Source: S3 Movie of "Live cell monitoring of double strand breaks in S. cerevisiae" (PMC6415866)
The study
The authors use fluorescently tagged repair and checkpoint proteins in living budding yeast to follow DNA double-strand breaks made at known chromosomal sites by the galactose-induced HO endonuclease, and test which factors influence where the breaks are in the nucleus.

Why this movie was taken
It is one of three movies of strain DW546, which has HO cut sites on three different chromosomes and lacks the recombination protein Rad52 (rad52Δ). Cells express the checkpoint protein Ddc2 fused to GFP (green), which binds near broken DNA ends and does not need Rad52 to do so. Filming began 3 h after HO induction, on a spinning disk confocal microscope; z-slices were 0.5 µm apart, and presented images are generally maximum projections. Single panel. The printed clock runs from 00:00 to 08:30, apparently min:s, which over 18 frames is about 30 s per frame. Scale bar 5 µm. The caption does not say whether the GFP is the standard or the monomeric version.

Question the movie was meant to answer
In cells with three breaks and no Rad52, how do the number, position and brightness of the Ddc2-GFP signals behave over several minutes?

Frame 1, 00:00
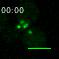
This budding yeast cell is carrying broken chromosomes that it cannot repair by recombination, and its checkpoint machinery is gathered on the damage. HO has had three hours to cut sites on three chromosomes. In yeast generally, nucleases resect the ends, RPA coats the exposed single strands, and Ddc2 brings the Mec1 kinase to that RPA (PMC6692047), starting the signal that arrests cells before anaphase. Rad52 would normally load Rad51 for homology search and help gather breaks into shared repair centres (PMC7000754). Without it, the film asks whether Ddc2-marked breaks still meet, stay together or remain apart.

Ddc2-GFP is already concentrated in at least four places: a bright compact focus, a dimmer, broader one, an elongated signal that is probably two foci touching, and a separate focus. The damage is therefore not collected at one site. More foci than cut sites could mean that both sister chromatids were cut, or that the two ends of a break have separated. The signals span about 2.7 µm, somewhat more than a typical round nucleus. The outlying focus lies just inside the edge of a faintly fluorescent neighbouring cell body, while the others lie outside it. It may therefore sit in a nuclear lobe pushed through the bud neck, as happens in yeast arrested before anaphase (PMC5365125), or in another nucleus; no nuclear boundary settles this. Projection can also make foci at different depths appear to touch.

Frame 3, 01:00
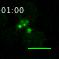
The Ddc2-marked breaks are moving within the nucleus without fusing, and contact between two of them does not last. The elongated signal becomes one compact oval at 30 s. By 01:00 it has opened into a small central focus and a dimmer one about 0.9 µm away, so five foci can now be counted. This supports the earlier reading of two touching foci. The fifth focus is unlikely to be a new break, since it emerges where the pair was.

Resected ends probably jostle by constrained chromatin diffusion, meeting and parting within tens of seconds. Separation at this speed suggests nothing strong was holding these two together, as might be expected without Rad52, though they may have overlapped only in projection.

The outlying focus has moved about 0.5 µm toward the others, shrinking the widest spacing to about 2.5 µm. That makes a shared nucleus more plausible but does not prove it. Its brighter, broader look could be more Ddc2 or simply a change in focus.

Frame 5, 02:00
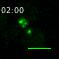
The broken ends keep changing neighbours, and four of them may now be moving together. Around their common centre all four main Ddc2 foci shift in the same rotational sense through 01:30 and 02:00, though by different amounts, roughly 20° to nearly 60°. That suggests the nucleus is turning, with local chromatin jostling added, although 30 s steps leave identities uncertain and independent diffusion could look similar. Two foci about 1.1 µm apart at 01:00 draw to roughly 0.9 µm at 01:30 and are bridged into a streak at 02:00; given the earlier pair that separated, this need not be a stable repair centre, and overlap in depth remains possible.

The outlying focus does not join this turn. It shifts only about 0.3 µm, and the greatest spacing widens to about 2.8 µm mainly because the bright focus swings nearly 1 µm away from it. The spacing change therefore says little about whether the nucleus is shared. More telling, the outlying focus still lies inside the edge of the neighbouring cell body and beyond the haze, probably unbound nuclear Ddc2, around the other four, as expected for a nuclear lobe across the neck or a second nucleus.

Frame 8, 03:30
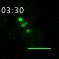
The Ddc2-marked breaks regroup again: two that were bridged at 02:00 separate briefly, then come together. The bright focus and its dimmer partner are about 0.9 µm apart at 02:30, touch by 03:00 and form one compact bright spot at 03:30, leaving four resolved foci. The dimmer site has probably moved into the bright one rather than lost its Ddc2, though it could lie above or below it. Chance contact is enough to explain this; lasting fusion is not shown. The two neighbouring foci stay linked but distinct, 0.6 to 0.8 µm apart, so they may be tethered, perhaps as ends of one break or as sister copies.

The outlying focus swings about 0.5 to 0.7 µm in, out and back again, reaching about 3.4 µm from the bright focus at 03:00. Such strides further favour a nuclear extension or separate nucleus; microtubule pulling, known to move arrested yeast nuclei, is one possible driver. The pair tilts one way and then back, so the earlier coherent turn has not continued and looks more like independent jostling.

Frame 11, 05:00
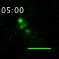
The Ddc2-marked breaks now keep the same arrangement for 90 s: a merged bright site, a linked pair and the outlying focus. The partner that joined the bright focus at 03:30 has not visibly separated by 05:00, making this the longest contact so far, although the site looks briefly two-lobed at 04:00 and broad at 04:30. The site now carries about 1.5 times the signal the bright focus had alone before contact, close to the sum of the two. That favours the Ddc2 of two breaks lying together over loss of Ddc2 from the partner. Foci far apart in depth should not add up in a maximum projection, so some clustering can probably last minutes without Rad52, though the breaks may lie side by side rather than fused.

The linked pair closes into one body at 04:00, then reopens to 0.7–0.9 µm. Repeated return to a similar short spacing strengthens the idea of a tether. The pair's peaks soften by 05:00, but its summed signal stays within about 10%, so its Ddc2 has spread out or shifted in depth rather than been lost.

The outlying focus still moves 0.3–0.5 µm per step, fading and sharpening as it goes, probably by changing depth. It ends about 2.7 µm from the bright site, still apart.

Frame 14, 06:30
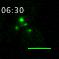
The supposedly linked breaks come apart, so the tether suggested earlier now looks weak or absent. These two Ddc2 foci widen from 0.7–0.9 µm at 05:00 to about 1.1 µm over the next minute, then to about 2 µm by 06:30. Most of the last step comes from one focus moving roughly 0.9 µm away while its partner barely shifts, arguing against a turn of the whole nucleus. Flexible chromatin could still connect them; a local pull or nuclear deformation could also drive the move.

The bright site stays unsplit, so its apparent merger has lasted about 3 min. Contacts without Rad52 therefore differ in persistence, unless two breaks are simply aligned in depth.

The two parted foci together hold as much Ddc2 signal as when they were linked, so separation costs them no visible Ddc2. The outlying focus remains about 2.9 µm from the bright site and still inside the neighbouring cell body's edge, but it is no longer uniquely isolated. Distance alone is therefore weaker evidence for a second nucleus, and one nucleus elongated across the neck is plausible.

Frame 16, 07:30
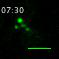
The Ddc2-marked breaks draw closer together without joining, so the spreading seen at 06:30 is partly reversed. The outlying focus moves about 0.5 µm inward by 07:00 and then nearly stops, shrinking its distance from the bright site from 2.9 to 2.5 µm. The separated pair stays nearly 2 µm apart until 07:00, then closes to about 1.6 µm, well short of its old 0.7 µm spacing. This looks like jostling in a confined space, perhaps with relaxation of a stretched nucleus; tilting in depth could also shorten these distances.

The bright site stays single and compact, extending its apparent merger to about 4 min. It still holds about 1.6 times the signal the bright focus had before contact, consistent with the Ddc2 of two breaks in one place, though more resected DNA at one site would look similar. The separated pair also keeps its signal; only the outlying focus is clearly weaker than a few minutes ago. It has moved up against the inner edge of the neighbouring cell body, toward the other foci, which makes one nucleus spanning the neck more plausible. The middle focus is broad and drawn out by 07:30, possibly two ends parting or motion during the z-stack, so four sites remain clearly countable.

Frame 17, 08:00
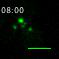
The Ddc2-marked breaks spread apart again, so the inward movement seen at 07:30 was only a temporary fluctuation. The outlying focus moves about 0.6 µm outward, while the focus at the opposite edge shifts about 0.3 µm the other way. They are now about 3.3 µm apart, up from 2.5 µm, whereas the bright site and middle focus move only about 0.2 µm. Opposite outward steps do not fit drift of the whole cell; independent chromatin motion, a stretching nucleus or one turning in depth could each produce them. The suggested relaxation of a stretched nucleus was not sustained, and whether one nucleus holds all the foci remains open.

The drawn-out middle signal now looks like a dim focus with a fainter spot about 0.7 µm away, toward the bright site. Two ends of one break may be separating, but the spot is dim and needs to reappear. The bright site broadens slightly without splitting, extending its apparent merger to about 4.5 min.

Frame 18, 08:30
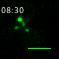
The Ddc2-marked breaks end the film still apart, with the two edge foci swinging back toward each other. The outlying focus moves about 0.7 µm and the opposite one about 0.4 µm, cutting their separation from 3.3 to 2.3 µm. Both keep nearly the same distance from the bright site but swing around it in opposite senses, which rules out a nuclear turn within the image plane, though not one that tips the nucleus in depth. Independent chromatin motion in a confined, perhaps deformable nucleus also fits, and the nuclear boundary is still unseen.

The faint spot from 08:00 no longer stands apart; the middle focus is one elongated body about 0.4 µm nearer where the spot lay. Its signal now equals that of the spot and the dim focus together at 08:00, as expected if one site briefly parted and rejoined. Because the split shows clearly in a single frame, lasting separation of break ends remains unsupported.

The bright site is unsplit after 5 min. In this cell without Rad52, Ddc2 therefore stays on several scattered sites, with one apparent lasting contact and no collection into a single centre.

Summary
HO has cut three chromosomes in this cell, and Ddc2-GFP marks the damage. From other work, Ddc2 brings Mec1 kinase to RPA-coated single strands at resected ends (PMC6692047) and so sustains checkpoint arrest. Without Rad52, homology-driven repair is blocked but this signalling can continue.

At 00:00 Ddc2 already sits at four or five separate sites. One lies inside the edge of a neighbouring cell body and stays there; the others lie outside it. An apparent double focus opens by 01:00, giving five. Until 03:00 the sites keep changing neighbours. At 03:30 two foci come together at the bright site, which stays unsplit to 08:30. Two others remain 0.6–0.9 µm apart or briefly touch until 05:00, then separate to about 2 µm by 06:30. The outlying focus swings in and out but never joins. From 07:30 to 08:30 the edge foci spread and approach again, ending with four sites.

Constrained chromatin motion, perhaps with nuclear deformation or turning, probably explains most of this; in Rad52-positive cells a single Ddc2-marked break roams within a radius of about 1 µm (PMC12325611). A nucleus spanning the bud neck, known from cells arrested before anaphase (PMC5365125), would explain the outlying focus, but the nuclear boundary is never seen.

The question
Partly answered. Ddc2 stays on several sites: five at 01:00, mostly four from 03:30, and never one. Positions change by up to about 0.9 µm per 30 s. One contact lasts about 5 min (03:30–08:30), while others break within minutes (01:00, 06:30). Brightness shifts between sites more than it is lost. The bright site rises to 1.5–1.7 times its earlier signal once its partner joins, close to the sum of the two. The pair that parts keeps its summed signal, the outlying focus falls by about half after 03:00, and the total in foci stays within about 10% from 03:30.

The movie cannot show that Rad52 loss causes the scatter, because there is no matched Rad52-positive cell. Two companion cells of the same strain also show several moving foci. Two companion cells of another three-break strain, VE290, show two foci almost throughout, but its caption gives no genotype. Nor can the movie match foci to cut sites, fully separate true contact from overlap in depth, or exclude GFP dimerisation as the cause of the lasting contact.

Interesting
1. There are more foci than cut sites (00:00–03:00, and still four later). Both sister chromatids may be cut, or break ends may have separated. The count is fairly sure, the cause is not, and a second nucleus could contribute. Label DNA on both sides of each cut with different operator arrays, and mark the nuclear envelope.

2. The bright site gains signal when its partner vanishes into it, and it and the parted pair then hold their signal while the diffuse glow of the cell bodies fades by about two thirds (00:00–08:30). It may combine the Ddc2 of two breaks, carry longer resected DNA, or keep exchanging Ddc2. Confidence is moderate that two sites' signal is combined and low for the reason, since focus, bleaching and display limits affect brightness. Measure summed z-stack intensity, co-image RPA, bleach the site and follow recovery, and repeat with monomeric GFP.

3. Two foci stay close for minutes, then part to about 2 µm (05:00–06:30), with one doing most of the moving. A link between ends or sisters may have failed, or a local pull may have acted. Confidence is low, because 30 s steps leave identities uncertain. Image faster in 3D with tagged cut sites, and add nocodazole to test microtubule pulling.

